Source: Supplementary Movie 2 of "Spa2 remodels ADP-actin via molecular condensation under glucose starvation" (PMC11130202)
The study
The authors remove glucose from living budding yeast, or block its use, and examine how actin cables and actin-binding proteins respond in wild-type and mutant cells, alongside measurements of cellular ATP and experiments with purified proteins.

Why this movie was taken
It is the ATP measurement that accompanies the actin cable movies. Cells express QUEEN, a fluorescent ATP biosensor excited at two wavelengths (about 410 and 480 nm); the 410/480 ratio represents ATP concentration, a higher ratio meaning more ATP. Three panels, left to right: QUEEN in otherwise wild-type cells; hxk2Δ, lacking the major glucose kinase; cbp2Δ, a respiration mutant in which splicing of a cytochrome b pre-RNA is disabled. All are switched to medium without glucose. Spinning-disk confocal, cells stuck to concanavalin A-coated glass. The display appears blue to green; the paper does not say whether this is a ratio map or a merge of the two excitation channels. The printed clock runs from 00:00 to 30:00 (min:s), in 13 frames. Scale bar 2 µm.

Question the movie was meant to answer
Does the ATP sensor signal change during 30 min of glucose starvation, when, and does this differ between the three strains?

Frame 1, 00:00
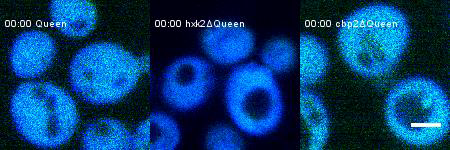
Budding yeast growing on glucose make most of their ATP by glycolysis and fermentation, even with oxygen present. Hexokinases, chiefly Hxk2, phosphorylate incoming glucose, and mitochondria can add ATP by respiration. The plasma-membrane proton pump, protein synthesis and actin turnover continually spend it. Removing glucose cuts off the main fuel, so the ATP level should then depend on how far cells slow consumption and burn internal reserves. The mutants probe each supply. hxk2Δ cells must phosphorylate glucose with Hxk1 and Glk1; they might be expected to lean more on respiration, yet in other work they grew normally on glucose and were almost insensitive to the respiratory inhibitor antimycin (PMC7618711). cbp2Δ cells cannot make cytochrome b and so lack a working respiratory chain to fall back on.

At time zero, QUEEN fills the cytoplasm of all three strains and is excluded from vacuoles, the dark compartments seen most clearly in hxk2Δ and in one cbp2Δ cell. The cells are intact, and the sensor is fairly even across the cytosol, as expected if ATP diffuses freely. Relative to wild type, cbp2Δ cells start slightly nearer a low 410/480 balance and hxk2Δ cells nearer a high one, if the display merges the two excitations in the usual way, which could mean different starting ATP levels. The cell-free background differs too, however, so panel scaling may contribute; each strain's change from its own start is the safer comparison.

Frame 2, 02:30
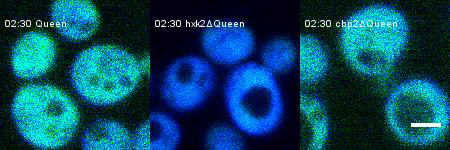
Within 2.5 min of losing glucose, wild-type cells have probably lost a sizeable part of their ATP. Their QUEEN signal shifts throughout the cytosol: the presumed 410/480 balance falls by roughly half in the small cell, the large one below it and the large cell with several small vacuoles, and by about 30% in the cell at the upper edge. The 480-type signal rises while the 410-type signal drops, as expected of a lower ratio rather than simple bleaching. A fall this fast suggests that ATP use outran supply once glycolytic flux stopped. In bulk assays, too, glucose withdrawal cuts ATP within 30 s (PMC7618711). Cytosolic acidification, known to accompany starvation, could also affect the sensor.

hxk2Δ cells nearly hold their starting balance. They may respire internal or other fuels, or they may cut ATP spending sooner; bulk measurements favour an altered set point in this mutant (PMC7618711), though they also report a quick, smaller ATP drop that is not evident here. cbp2Δ cells shift the same way as wild type, but less. They started nearer the low-ratio state, so the smaller shift does not show better ATP maintenance. Vacuole outlines change in some wild-type cells, but movement or refocusing could explain that.

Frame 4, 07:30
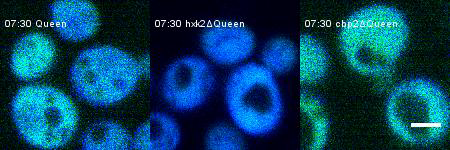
Wild-type cells are probably rebuilding their ATP, so the early fall looks like a transient shortfall rather than the start of steady depletion. Their QUEEN balance turns back toward the presumed high-ratio state, but each cell keeps its own timetable. The large cell with several small vacuoles regains well over half of its loss by 05:00, and the upper-edge cell also shifts back early. The small cell and the large one below it, which fell furthest, have recovered only a small part. A likely cause is respiration taking over with internal fuels while ATP-consuming processes slow; changing cytosolic pH could also alter the signal.

cbp2Δ cells show no such rebound and drift further toward the low-ratio state, as expected if recovery needs a working respiratory chain. That opposite direction also argues against simple bleaching of one excitation signal. hxk2Δ cells avoid an abrupt fall, but all of them have begun a small shift toward the low-ratio state, about 5 to 12% from the start. Their 480-type signal tends to rise as the other falls, so this probably reflects a slow loss of ATP rather than bleaching alone.

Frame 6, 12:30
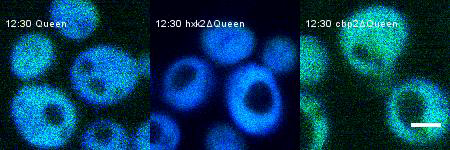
Wild-type cells are probably still refilling their ATP pool, and now the slowest cells are catching up. The small cell and the large one below it, which fell furthest, move their QUEEN balance further toward the presumed high-ratio state, while the upper-edge cell and the large cell that recovered early barely change. The differences between neighbours therefore narrow without disappearing. A plateau in the early cells suggests that ATP supply, probably from respiration of internal fuels, again matches a reduced demand. The laggards may have begun with less respiratory capacity or slowed their consumption later; the movie cannot separate these.

cbp2Δ cells still show no rebound and stay near the low-ratio state, with at most a slight further drift, strengthening the link between recovery and respiration. Residual ATP production and lower spending may be near balance, but the sensor could also be near its floor: a bulk assay found ATP in starved cbp2Δ cells falling to almost undetectable levels (PMC4811765). hxk2Δ cells on average continue their gradual drift toward the low-ratio state, now about 7 to 15% from their start, without the abrupt fall of wild type. Wild-type vacuole profiles vanish and return within minutes, more like organelles moving through the optical section than lasting remodelling.

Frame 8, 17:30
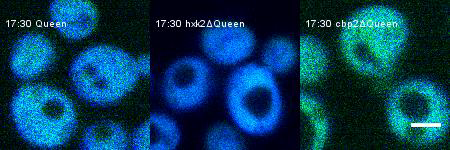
Wild-type cells are probably settling at a new ATP balance, with the last recovery now slow. The small cell and the large one below it still edge toward the presumed high-ratio state, while the upper-edge cell and the early recoverer hold their plateau. None of the four shows a renewed fall, so respiration of internal fuels, perhaps helped by reduced spending, seems able to sustain the pool for now. The slow tail in the laggards may reflect gradual gain of respiratory flux or slowing consumption; a contribution from changing cytosolic pH cannot be excluded.

cbp2Δ cells have levelled off near the low-ratio state, and the gap from the wild-type laggards widens because those cells keep recovering. After more than 17 min without rebound, a merely delayed recovery looks less likely, though one cannot rule it out. hxk2Δ cells keep sliding slowly toward the low-ratio state, by about 11 to 19% since the start. An early fall has been avoided, but their supply does not seem to match demand completely.

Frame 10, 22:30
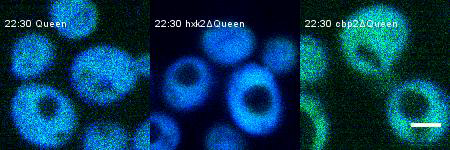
Wild-type cells have probably finished most of their ATP recovery, and the neighbours now look more alike. The small cell and the large one below it, the slowest to recover, make a last modest shift toward the presumed high-ratio state, while the early recoverers change little. All four still sit roughly 7 to 17% short of their starting balance, so the pool seems rebuilt only in part. With no external glucose, this plateau implies that respiration of internal fuels now roughly matches reduced spending.

cbp2Δ cells stay near the low-ratio state without a clear further drift, so they too may be near balance, or near the sensor's lower limit. hxk2Δ cells continue their slow slide, now about 14 to 21% below their own start. It is as large as the deficit left in wild type, although it built up without an early dip.

Vacuoles still change profile within minutes: the one in the large lower wild-type cell elongates and rounds up again, and the one in the upper cbp2Δ cell narrows. Even the respiration mutant's cytoplasm therefore seems not to have frozen solid, although shifts in focus could contribute.

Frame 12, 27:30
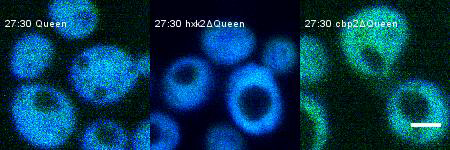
Wild-type cells are holding the ATP balance they rebuilt. Their QUEEN balance changes little in any of the four cells I have followed, and the former laggards now resemble their neighbours, so respiration of internal fuels probably still covers a reduced demand. From other work, starved yeast can draw on stored carbohydrate and lipid, but this movie cannot show which fuel is burning. cbp2Δ cells stay near the low-ratio state with no clear rebound after 27 min, which makes a simple delay still less likely. Both of their excitation signals fade together, so the level ratio does not mean unchanged brightness. hxk2Δ cells drift on toward the low-ratio state, now about 16 to 29% below their start, as if a slow imbalance between ATP supply and use persists.

Vacuoles change more than the sensor does in wild type. The large lower cell's vacuole broadens and moves toward the cell edge, and vacuole profiles appear in the upper-edge cell and a bottom cell. The largest hxk2Δ vacuole also widens. Vacuole movement or swelling could explain this, and swelling under glucose starvation is known (PMC4811765), but a focus change could too, especially with several wild-type cells changing together.

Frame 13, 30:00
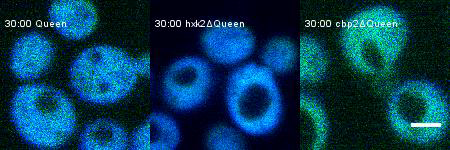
Wild-type cells end the half hour with most of their rebuilt ATP balance intact, about 12 to 18% below where they began. QUEEN slips slightly in the small and upper-edge cells, too little to call a renewed fall, so supply and reduced demand still appear nearly matched. cbp2Δ cells finish near the low-ratio state without clear rebound. hxk2Δ cells finish 19 to 30% below their own start, the end of a gradual, nearly continuous slide.

Taken together, the strains suggest that losing glycolytic flux causes the early ATP drop and that respiration is needed to reverse it. hxk2Δ cells escape the abrupt drop but not a slow one. Their mitochondria may already have been respiring, or they may have cut consumption earlier; the movie cannot decide. It shows few cells per strain and does not measure respiration or pH directly, so this remains an inference.

The vacuole profile that had appeared in the upper-edge wild-type cell fades again, which favours movement through the optical section or a focus change over swelling. Vacuoles also change shape in an hxk2Δ cell and the upper cbp2Δ cell within minutes, while the sensor hardly changes over the same step, so these shape changes do not track ATP.

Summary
Budding yeast on glucose make most ATP by glycolysis, spend it continually, and can add more by respiration. In wild type, QUEEN shifted toward the presumed low-ratio state by 02:30, the ratio falling by 30 to 54% in the four cells followed, as if ATP use outran supply once glycolytic flux stopped. The shift then reversed: one large cell regained well over half its loss by 05:00, while the small cell and the large one below it, which fell furthest, recovered gradually until about 22:30 to 25:00. All four then roughly held a balance 12 to 18% below their start at 30:00. Respiration of internal fuels together with reduced spending probably explains this.

cbp2Δ cells, which lack a working respiratory chain, shifted the same way, went further until about 12:30, and stayed low without clear rebound. hxk2Δ cells had no abrupt fall, but all six slid slowly and almost continuously to 19 to 30% below their start. Together the strains suggest that respiration is needed to restore ATP after glycolysis stops. Why hxk2Δ cells escape the early drop is open: prior respiration is one possibility, but growing hxk2Δ cells were almost insensitive to antimycin, and earlier shutdown of ATP use has been proposed instead (PMC7618711). Respiration, spending and pH were not measured here.

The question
Answered in outline. The sensor signal changes in all three strains, and its time course differs. Wild type falls by 02:30, is partly recovered at 07:30, and plateaus short of its starting balance by 22:30 to 30:00, with clear differences between cells. cbp2Δ cells shift by 02:30, level off by about 12:30 at 53 to 72% of their starting ratio, and remain shifted. hxk2Δ cells change little by 02:30, then drift down by about 7 to 15% at 12:30 and 19 to 30% at 30:00.

Opposite movement of the two signals in wild type and hxk2Δ argues against bleaching alone, but calling the changes ATP loss and recovery assumes the usual channel merge. The brightest 410-type signal is clipped in the display, so percentages are approximate, and in wild type the remaining deficit may be larger. Without a calibrated ratio, the movie cannot give ATP concentrations or compare starting levels between panels. There are few cells per strain and no glucose-fed control. QUEEN is nearly pH-insensitive only at about pH 7.3 to 8.8 (PMC4185378), while starved yeast can acidify to about 6.4 (PMC4811765), so pH could contribute.

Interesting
1. Neighbouring wild-type cells fell and recovered on different schedules. They may have differed in respiratory capacity, energy stores or cell-cycle stage. I am fairly sure of the difference, unsure of its cause. A bulk assay instead found wild-type ATP stable at about 30% after starvation, held there by respiration (PMC4811765), so the rebound may depend on conditions or on the sensor. Imaging QUEEN with a mitochondrial-potential dye and a cell-cycle marker in many cells, beside bulk ATP assays, would test this.

2. cbp2Δ cells reached a low plateau rather than drifting down continuously. Residual fermentation of stored carbohydrate may match reduced spending, but bulk ATP in this mutant became nearly undetectable (PMC4811765), so the sensor could be near its lower limit. My confidence in a true balance is low. Calibrating QUEEN, adding 2-deoxyglucose plus antimycin to see whether it falls further, and removing glycogen and trehalose synthesis would help. In the matching actin movie, of other cells, thick cables appear by 02:30 in wild type and cbp2Δ, but wild type has lost most by 10:00 while cbp2Δ keeps some to 30:00, in step with ATP recovery or its absence.

3. hxk2Δ cells slid slowly where wild type dipped and rebounded. I am fairly sure of the slide, unsure that it is ATP rather than a slow pH or optical drift. Adding antimycin during starvation, and imaging an ATP-insensitive QUEEN in the same strain, would separate these.

